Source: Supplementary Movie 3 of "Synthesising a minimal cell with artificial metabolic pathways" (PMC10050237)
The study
The authors couple a chemical reaction chain to giant unilamellar vesicles (GUVs), with no living cells. Glucose oxidase makes hydrogen peroxide from D-glucose; peroxidase uses it to polymerise aniline into polyaniline on the vesicle membrane. They test how this affects the vesicles.

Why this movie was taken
It tests the full system, combining the reaction, a supply of membrane molecules and a sugar difference across the membrane. The GUV is AOT (a surfactant) plus cholesterol, 9:1, prepared with 100 mM sucrose inside and moved into reaction mix with 100 mM fructose; the membrane is less permeable to sucrose. A micropipette injects D-glucose with AOT micelles and SDBS + cholesterol micelles; a second pipette supplies a counter flow. Single-panel phase contrast, 40x objective, no fluorescent marker. Arrows and numbers are the authors' labels for tracked vesicles. Printed: seconds since injection began (0 to 200 s) and injection ON/OFF; injection was stopped at about 70 s. Scale bar 10 µm.

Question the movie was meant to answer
What happens to the shape, size and number of the tracked vesicles during injection and after it stops?

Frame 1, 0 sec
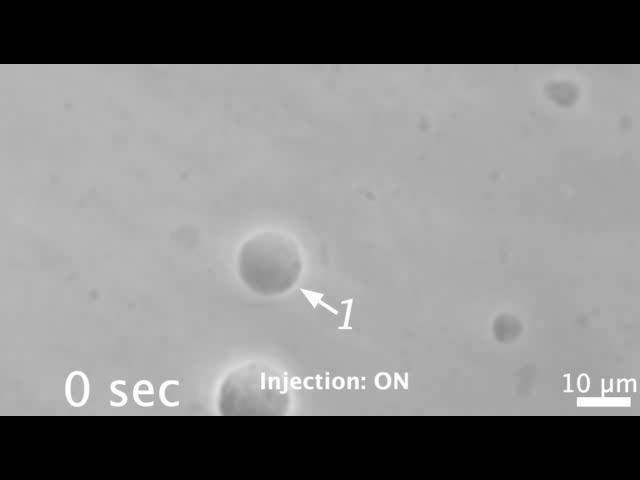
The vesicle is a cell-like container with no living parts: a closed AOT and cholesterol membrane around trapped sucrose. AOT's negatively charged head groups probably gather anilinium and template its polymerisation. Once D-glucose arrives, glucose oxidase should make hydrogen peroxide, which peroxidase uses to build polyaniline on the membrane. The injected micelles offer AOT and cholesterol that the membrane can take up to gain area. Fructose leaks in faster than sucrose leaks out, so water should follow and add volume. The balance between the two matters: matched gains would let a sphere grow, while excess area would let it deform and perhaps divide. The movie tests which happens, and whether it continues once the supply stops.

At 0 s injection has only just begun, and vesicle 1 is still a single smooth sphere about 12 µm across, with no bud or neck, so it has little visible spare membrane. Its dark interior in phase contrast fits sucrose, which is optically denser than equimolar fructose, still being held inside, so the membrane is probably intact. A similar, slightly larger vesicle lies nearby, with smaller ones around them. Polyaniline and micelle uptake cannot be seen directly without a marker, so shape, size and number must report on them.

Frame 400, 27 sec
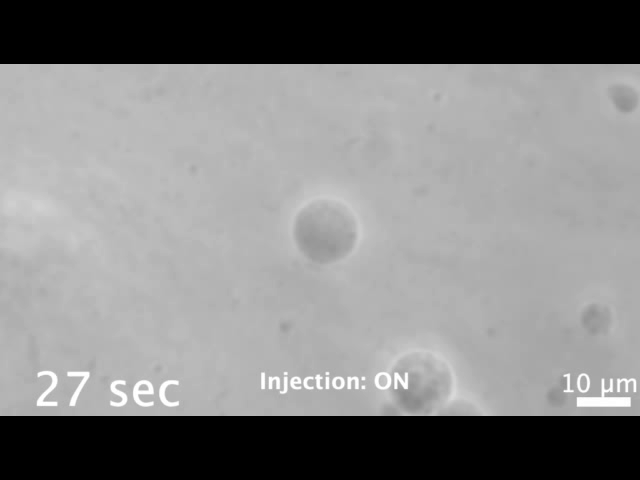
Vesicle 1 is still one closed sphere after 27 s of injection, so it has not visibly gained surplus membrane. Its diameter stays near 12 µm, with no lasting bulge, bud or neck. A few percent more diameter would be hard to detect here, so slow micelle uptake matched by water entry remains possible. This probably reflects a lag: micelles must arrive and fuse, while glucose must pass through two enzyme steps before polyaniline can form. The interior looks slightly less dark, which could mean fructose and water are diluting the sucrose, but a small focus change would do the same.

The small vesicle beyond it turns from smooth to mottled and less regular after about 18 s, perhaps an early deformation, though focus could contribute. The larger neighbour drifts into view with a grainy interior and another vesicle beside it; because that side was out of view earlier, this is not evidence of division.

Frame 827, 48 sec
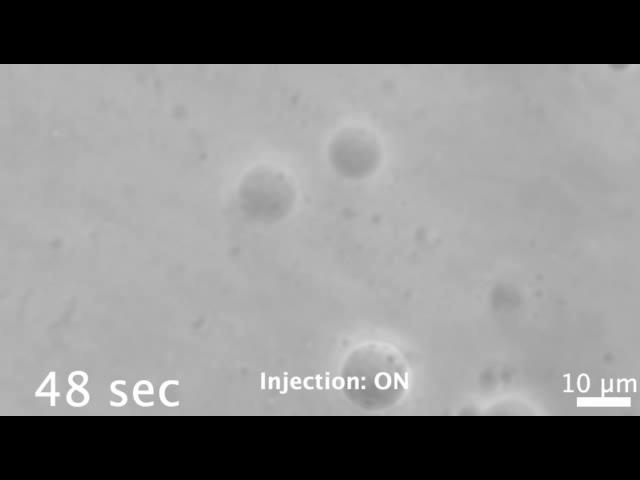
Vesicle 1 has probably divided: the authors now label two separate spheres, 2a and 2b, where it had been one. Its outline was still single at 37-38 s, with a dark patch near one edge. By 41-42 s a second rounded body bulged past its rim, then passed behind it, came out on the other side by 44 s and was clear by 47 s. The front body kept a round outline about 10.8 µm across while this happened, smaller than the 11.9 µm of vesicle 1 just before. That suggests the pair had already formed along the viewing axis and then rolled over each other, so any neck was hidden. A vesicle arriving from another focal plane is not fully excluded.

Splitting a sphere into equal spheres at fixed volume needs about 26% more membrane. The products measure roughly 10.4 and 9.6 µm, against 12 µm before, suggesting about 40% more area and 20% more volume, though focus makes this rough. Micelle uptake could supply the area and osmotic water entry the volume; polyaniline may help the neck break, but cannot be seen. The larger grainy neighbour stays single, so vesicles are not responding in step.

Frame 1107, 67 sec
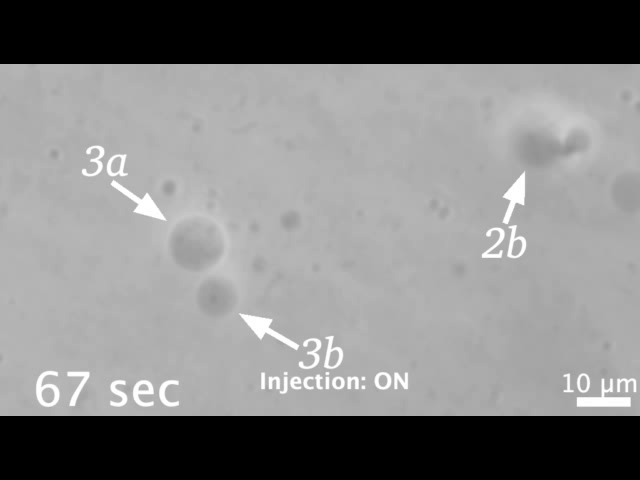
One daughter of the first split appears to divide again, so the membrane keeps gaining area while the supply lasts. The vesicle 2a has probably become 3a and 3b: a small uneven body gathers at its edge from 59-60 s, is a clear lobe by 61 s, round by 62-64 s, and sits clear of it by 67 s. This separation took under 10 s and is unequal, about 10.2 and 7.5 µm. Because 3a stays almost as large as 2a (about 10.5 µm), the pair needs very roughly 45% more area and 25-30% more volume, which fits micelle uptake plus osmotic water entry. A small vesicle arriving from another plane remains possible. The interiors of 3a and 3b remain dark, so division probably spilled little sucrose.

Vesicle 2b has not clearly divided. It grew only from about 9.6 to 10.3 µm between 48 and 55 s, then lay mostly outside the view. It returns blurred, with a smaller body apparently joined to it by a constriction. The smaller body is better defined than 2b, so the two lie at different depths and the constriction may only be their overlap. A small vesicle had been close to 2b since 55 s, while 2b was still a plain sphere, and could be the same body; a bud cannot be ruled out. Another sphere, about 7.5 µm across, has also been in view near 2b since 55 s, well separated from it, so it was not split off in this interval.

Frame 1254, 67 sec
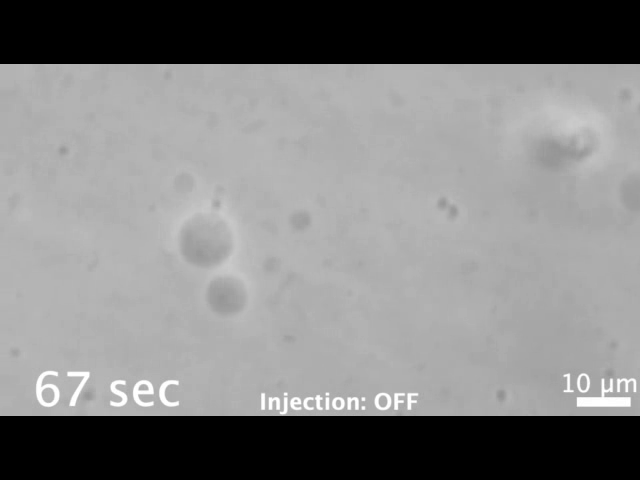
The supply of D-glucose and micelles has just been switched off, and the vesicles show no new division in this very short interval (the clock still reads 67 s). Vesicles 3a and 3b remain smooth, dark spheres of about 10 and 7.5 µm, so neither has visibly gained or lost membrane or sucrose. They stay about 2 µm apart, rim to rim, but they drift with the small vesicles around them, so moving together does not show a remaining tether; one too thin to resolve could still be there.

Vesicle 2b and the smaller body over its edge turn blurrier and grainier while 3a and 3b stay sharp, which fits their lying at another depth and says nothing about a neck. Micelles and glucose already delivered probably linger until they are diluted, and sugar exchange needs no injection. Growth could therefore outlast the supply; the sizes of all three tracked vesicles are the test of that.

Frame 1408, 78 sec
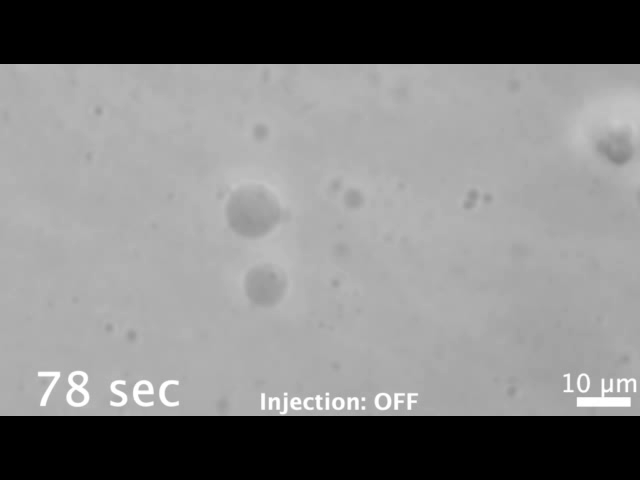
Vesicles 3a and 3b now behave as two independent compartments, and neither divides in the first ~10 s after the supply stopped. The gap between their rims widens from about 2 to 5 µm, which makes a short remaining tether unlikely, although a thin stretched one could go unseen. Vesicle 3a holds 10.2 µm. Vesicle 3b goes from about 7.5 to 8.1 µm, a possible first sign that water and membrane are still entering, though this is close to the focus error. Their interiors stay dark, so both probably still hold sucrose.

A tiny nub appears at the edge of 3a from about 76 s. It is preceded at 74-75 s by a darker patch inside the rim at the same place, and the rim turns angular there before the nub stands out. A small vesicle sliding out from above or below 3a would do this; a new bud is possible.

Vesicle 2b is a single round sphere about 11 µm across when the focus reaches its depth at 69-73 s, and the smaller body lies over it. This favours an overlying neighbour over a lobe of 2b. It looks irregular again at 78 s only after refocusing, so it shows no collapse.

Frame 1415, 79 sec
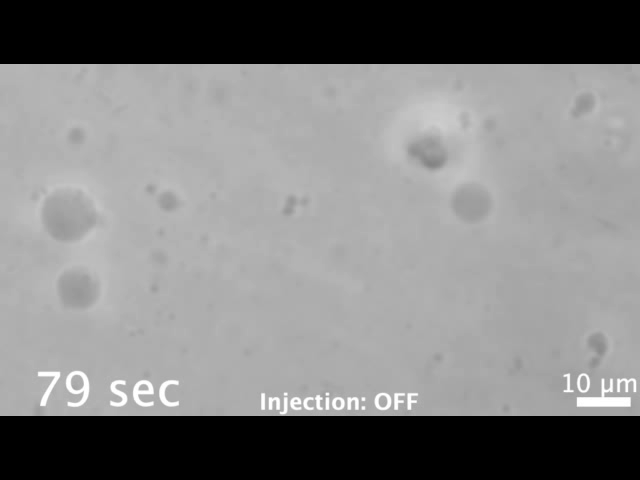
Vesicles 3a and 3b show no new growth or division in this interval. They remain smooth, dark spheres of about 10 and 8 µm with a gap still near 5 µm, so osmotic water entry and any leftover micelles have not changed them measurably. All the vesicles shift together because the view moved. The nub on 3a keeps its place on the rim, which slightly favours attachment, but nearby free vesicles also kept their positions, so it is not proof of a bud.

The shift brings back the smooth sphere of about 7.5 µm beside 2b. It had been in view from 55 to 68 s, when it lay well apart from 2b, so it is an older neighbour rather than a daughter that separated out of view. Vesicle 2b stays blurred and haloed, with small dark bodies over it, while the others are sharp; a different depth explains this best.

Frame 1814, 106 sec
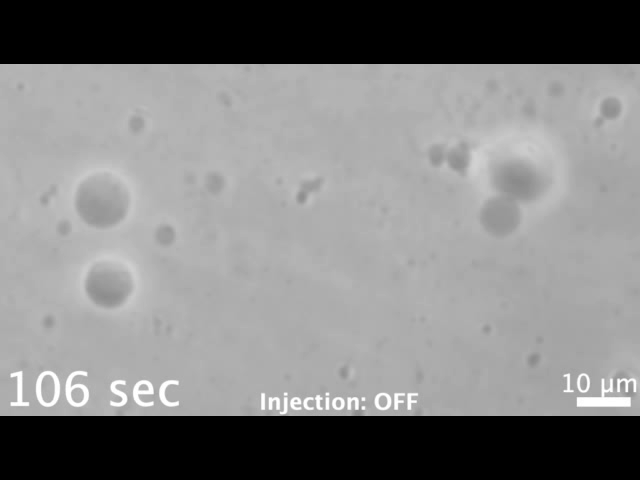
The vesicles have stopped dividing more than 35 s after the supply ended, but 3b keeps swelling. Vesicle 3b widens step by step from about 8.1 µm at 79 s to 8.5 µm at 88 s and 8.8 µm at 103-106 s, and comes back larger each time it is refocused. A neighbour of 7.6 µm in the same field keeps its size, so this is not a general focus effect. The gain is about 20% in area and nearly 30% in volume. Water entry driven by the sugar difference fits the volume, but the area needs leftover micelles or stored membrane. Vesicle 3a holds at 10.2 µm, so sisters are not responding alike, and both stay round and dark, probably retaining sucrose.

The nub on 3a becomes a separate small vesicle. At 86-87 s it is sharp while 3a is blurred, so it lies at another depth; by 88 s it sits apart as a pale disc, and it then moves away, about 4 µm across when sharp. It could be a released bud, but a vesicle sliding out from beneath 3a fits its depth better.

Vesicle 2b comes into focus at 83 s as an intact sphere of 11.3 µm and reads 11.5 µm at 100 s. The small bodies that lay over it move out past its edge between 88 and 106 s, so they were on top of it rather than newly shed. The 7.5 µm sphere drifts in and ends overlapping 2b in projection, so this is not a new bud.

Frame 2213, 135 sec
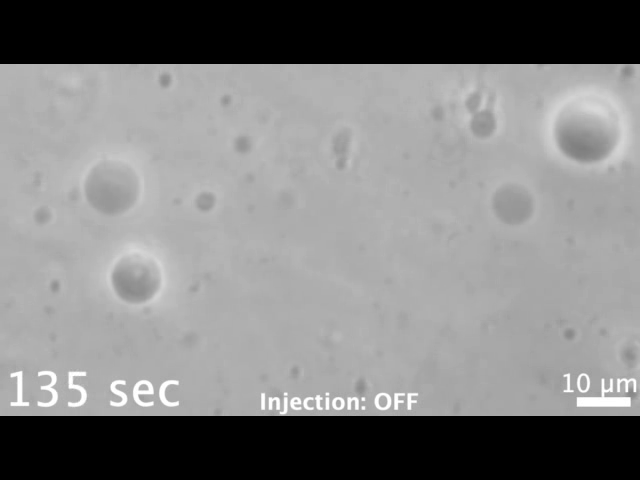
The vesicles no longer bud or divide more than 60 s after the supply ended, yet 3b and 2b are still growing as spheres. Vesicle 3b goes from 8.8 to 9.2 µm and 2b from about 11.5 to nearly 12 µm by 121 s and about 12.3 µm by 131-135 s, while the 7.5 µm sphere keeps its size and 3a stays at 10.2 µm. That is about 14% more volume in 3b and over 20% in 2b. Staying round means area and volume rise together: water entry driven by the sugar difference would fill the vesicles, and the extra membrane must come from leftover micelles or hidden folds. With area no longer running ahead of volume there is little surplus to make a neck, which could explain growth without division.

The gap between 3a and 3b widens from about 6.5 to 7.5 µm, so they move as free compartments. A mottled patch inside 3b could be an enclosed or overlying small vesicle. Vesicle 2b's interior is dark when in focus, probably still holding sucrose. The 7.5 µm sphere is clear of it by about 120 s, confirming a chance overlap; this sphere is paler, which fits a shorter optical path or more diluted sucrose. The small bodies that left 2b's edge now form a roughly 5 µm vesicle with a lobed tail, perhaps a membrane tubule or just small vesicles clustered together.

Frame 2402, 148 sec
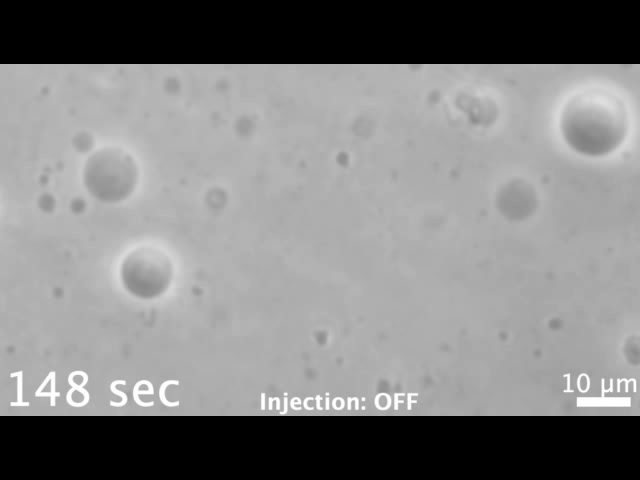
The vesicles still do not divide almost 80 s after micelle delivery stopped, while 3b is nearing the end of a slow swelling. Vesicle 3b moves from about 9.2 to 9.5 µm, small in this interval but in line with its steady rise from 8 µm at 79 s. Vesicle 3a stays near 10.2 µm and 2b near 12.3 µm, so the three are out of step. The gap between 3a and 3b widens from about 7.5 to 9.5 µm. Both blur at 139-141 s and return intact, so their brief apparent shrinkage is optical. Interiors still darker than the medium suggest that they retain sucrose.

The small vesicle now touching 3a's rim sharpens from a blur, so it more likely came from another depth than budded. The patch in 3b fades by 148 s, favouring an overlying or mobile small vesicle over a fixed membrane deposit.

The roughly 5 µm vesicle's lobed tail now overlaps its body. This fits a flexible attached chain or tubule, though tilting of a loose cluster would look similar.

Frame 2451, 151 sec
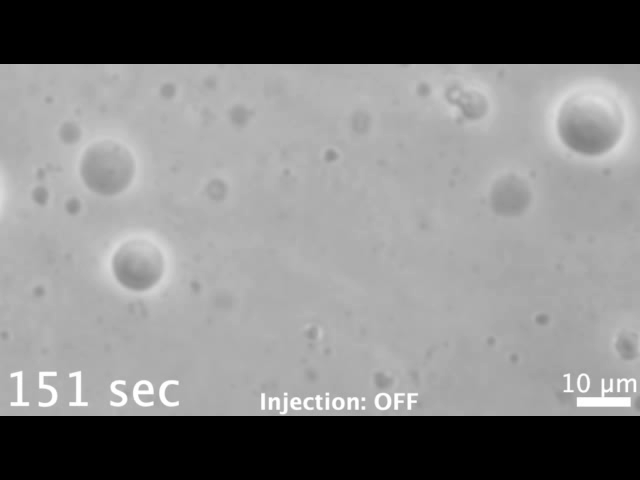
No large vesicle grows, buds or divides over these 3 s, about 80 s after the supply ended. Vesicles 3a and 3b keep their diameters near 10 and 9.5 µm and their gap of about 9.5 µm. The roughly 12 µm vesicle 2b and the 7.5 µm sphere also hold their size; apparent shrinkage near 151 s reverses with refocusing. Vesicle 3a looks paler than 3b although it is slightly larger, so path length alone does not explain this; different depth is likely, but more diluted sucrose is possible.

The small vesicle that touched 3a is now about 2 µm clear of its rim, which favours a free neighbour over a tethered bud. The lobed chain swings out from the 5 µm vesicle again yet stays beside it, strengthening the case for flexible attachment.

I read too much into the fading patch in 3b: it reappears at 149 s, so its visibility probably depends on focus, and an enclosed small vesicle remains possible.

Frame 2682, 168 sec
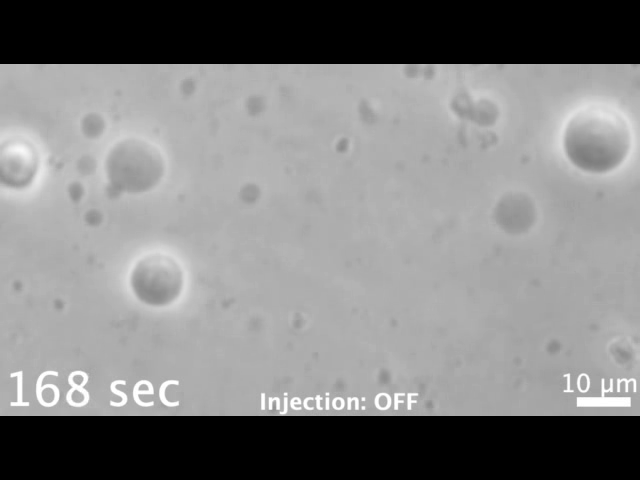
Vesicle 3a loses its round shape and begins to enlarge, the first clear change in it since the supply stopped, but division is unproven. It keeps 10.1 µm and a circular outline until about 160 s, then reads 10.4-10.5 µm by 164-168 s with one axis up to nearly 10% longer than the other. Its rim stays as sharp as before, so focus alone does not explain this. A darker patch lies within its outline from 154 s, the rim there turns angular by about 157-160 s, and a nub roughly 2.5 µm across stands out from 162 s, still touching at 168 s. Surplus membrane could drive a small bud and soften the outline, but the patch came first, so a small vesicle sliding out from above or below 3a fits at least as well. A second, fainter vesicle appears beside 3a at 158-160 s and moves clear, with no visible neck.

Vesicle 3b has stopped growing at about 9.6 µm and stays dark, and the 12 and 7.5 µm vesicles hold their sizes, so there is no general swelling. The 3a-3b gap reaches about 12 µm.

The ring-like patch inside 3b follows it, making an enclosed small vesicle likelier. The bright, ringed vesicle beyond 3a merely came into view.

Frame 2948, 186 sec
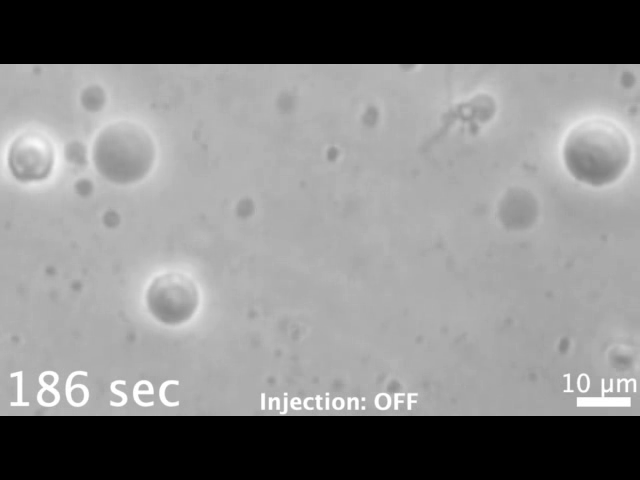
Vesicle 3a is swelling while it rounds up again, and it is not dividing. It widens steadily from about 10.5 to 11.3 µm, and the elongation it still had at 170 s is gone by about 180 s. That is roughly 16% more area and 25% more volume in 18 s, or 26% and 42% counted from its 10.1 µm of 160 s. Its rim stays sharp throughout, while 3b (9.6 µm) and the 12 and 7.5 µm vesicles keep their sizes, so a focus drift is an unlikely cause. Water entry would supply the volume and dilute the sucrose, which fits its pale interior; the area needs stored membrane or leftover micelles, since a circular outline can hide no more than a little slack.

The nub at its rim is gone by about 170 s, vanishing within about half a second although it took several seconds to emerge, while nearby small vesicles stay visible and no new free vesicle appears. That speed favours fusion with 3a or retraction into it over slow sliding, though a slight change of depth cannot be excluded. A 2.5 µm vesicle could add only about 6% to the area, so it does not account for the growth.

The 5 µm vesicle's chain extends into a thin tail beyond 10 µm, favouring a flexible membrane tubule over a loose cluster. The ringed vesicle is fully in view at about 8.5-9 µm, flattened on one side around an apparent inner compartment, perhaps an invagination or an enclosed vesicle.

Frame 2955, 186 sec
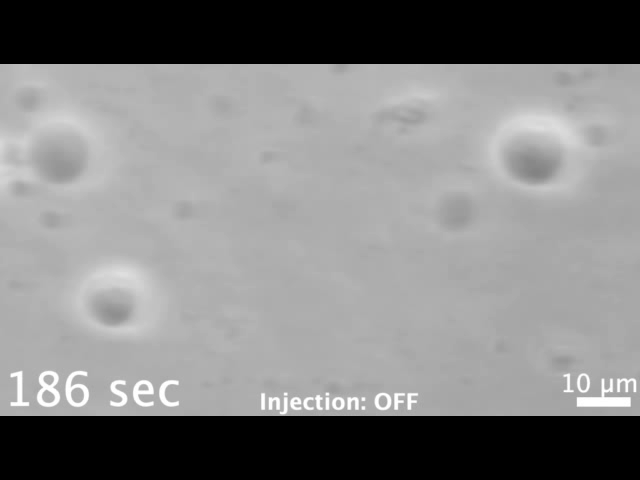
The vesicles do not change visibly here: the clock still reads 186 s, and they shift together as the view moves and focus is lost. Vesicles 3a and 3b keep almost the same spacing, and the roughly 12 and 7.5 µm vesicles remain beside each other, so none has divided, fused or burst.

Vesicle 3a looks smaller and shaded differently, as do the other spheres, but the change is too fast for real water or membrane loss. A blurred frame like this cannot test its swelling, which was followed over many seconds while its rim was sharp.

The tail of the 5 µm vesicle blurs into a smear, so its attachment cannot be judged, and the ringed vesicle has left the view.

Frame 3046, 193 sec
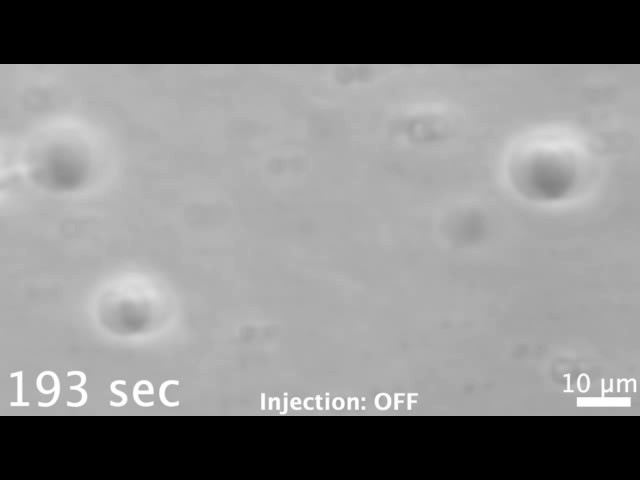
Vesicle 3a keeps swelling more than 120 s after the supply ended, while none of the large vesicles buds, divides or bursts. Once sharp, 3a reads 11.6 µm at 188 s, 11.7 µm at 190 s and about 12 µm by 192-193 s, continuing its rise from 11.3 µm at 185 s. Vesicle 3b (9.6-9.8 µm) and the roughly 12 and 7.5 µm vesicles keep their sizes, so there is little sign of new membrane elsewhere. Their distortion at 193 s is only loss of focus. Vesicle 3a stays round and paler than 3b while both rims are well defined, which makes a gain in volume with diluted sucrose plausible. It still must find about 10% more area in these few seconds, from stored membrane or leftover micelles.

A small ring stays inside the 12 µm vesicle, probably an enclosed vesicle. The 5 µm vesicle's thin tail reappears in place, favouring an attached tubule. The 7.5 µm vesicle has a tiny point on its rim that could be a tether or an adhering small vesicle.

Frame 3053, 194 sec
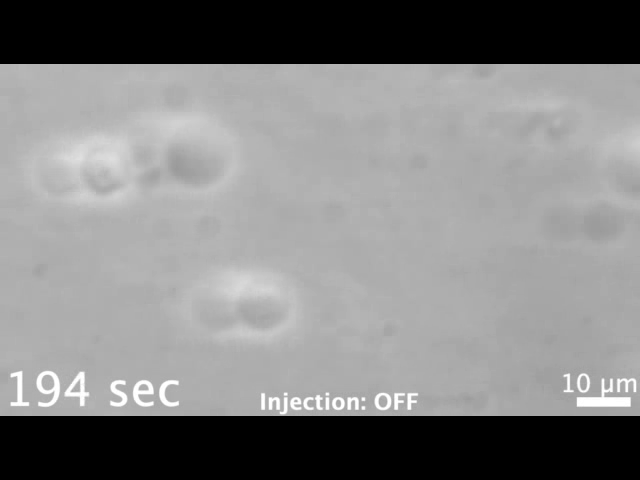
The vesicles show no real division in this second, although 3b and the 7.5 µm vesicle now look like touching pairs. Each doubled image has the same direction and a similar spacing, as expected when a moving view is recorded twice in one frame. A membrane would also need time to gain area and form a neck, and separate vesicles would not do so in unison along one axis.

Vesicles 3a and 3b keep nearly the same separation while the view moves, so nothing suggests a change in either, though neither can be sized in this blur. The ringed vesicle near 3a returns with a grainy inner structure, which supports an enclosed vesicle or invagination. Two small dark spots between them could be small vesicles or part of 3a's second image, so they are not evidence of budding. Whether the 5 µm vesicle's tail is still attached cannot be judged here.

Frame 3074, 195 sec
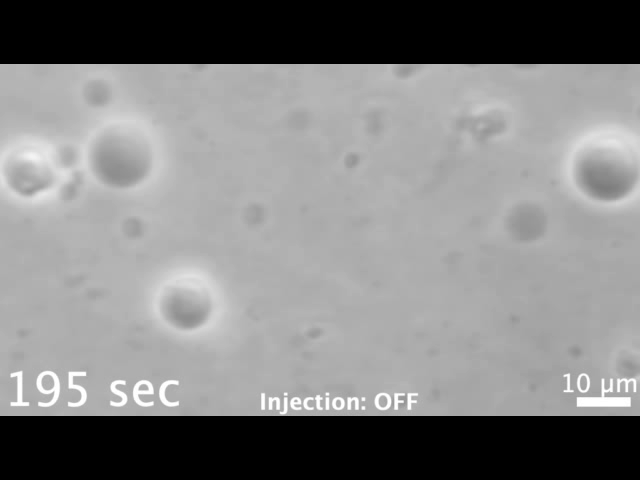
The vesicles keep their number about 125 s after micelle delivery ended. Vesicle 3b and the 7.5 µm vesicle are each a single round sphere once the view steadies, confirming that their paired look was a motion artefact. Vesicle 3a measures about 12 µm, close to its value at 193 s, and 3b about 9.5 µm, so 3a's swelling may be slowing, though this interval is too short to tell. Their rims are now about 19-20 µm apart, against 12 µm at 168 s, as expected for fully separated compartments.

I was too doubtful about the dark spots beside 3a: they sharpen into small vesicles, about 3-4 µm across with a smaller one, next to the ringed vesicle. They could be adhering neighbours or products of earlier budding, since no neck is seen. The ringed vesicle has a knob at its edge, perhaps part of its inner compartment. The 5 µm vesicle's thin tail is still beside it when sharp, again favouring an attached tubule. The darker interiors of 3b and the 12 µm vesicle suggest retained sucrose.

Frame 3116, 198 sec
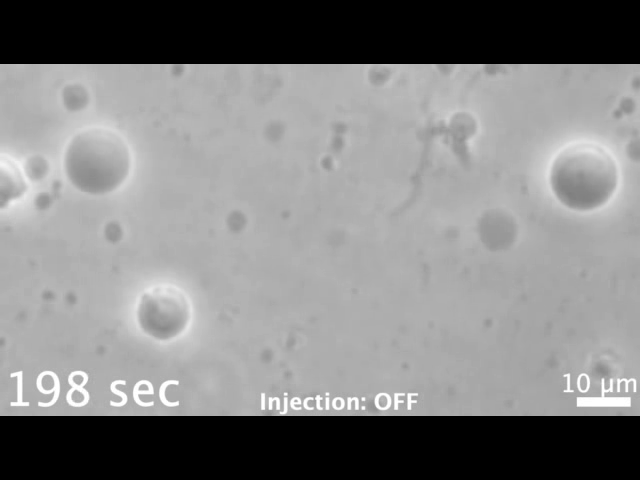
No large vesicle buds, divides or bursts nearly 130 s after micelle delivery ended. Vesicles 3a (about 12 µm) and 3b (about 9.5 µm) stay round with a gap near 20 µm, and the roughly 12 and 7.5 µm vesicles hold their sizes. Division stays off even though 3a has gained over 40% in area since 160 s, probably because water entry kept filling the new area and left no slack for a neck. Vesicle 3a is still paler than the similarly large 12 µm vesicle while both rims are sharp, so more diluted sucrose in 3a remains plausible, though depth still differs.

As focus improves, the 5 µm vesicle shows a thin, curved tail of at least 15 µm, plus a shorter, thicker process. The smooth curve favours a flexible membrane tubule, perhaps stored surplus membrane, but its root lies among small vesicles, so attachment to the body is unproven. Vesicle 3b again contains mottled, arc-like structure, probably an enclosed vesicle. The small vesicles near 3a keep their number, so none is seen forming.

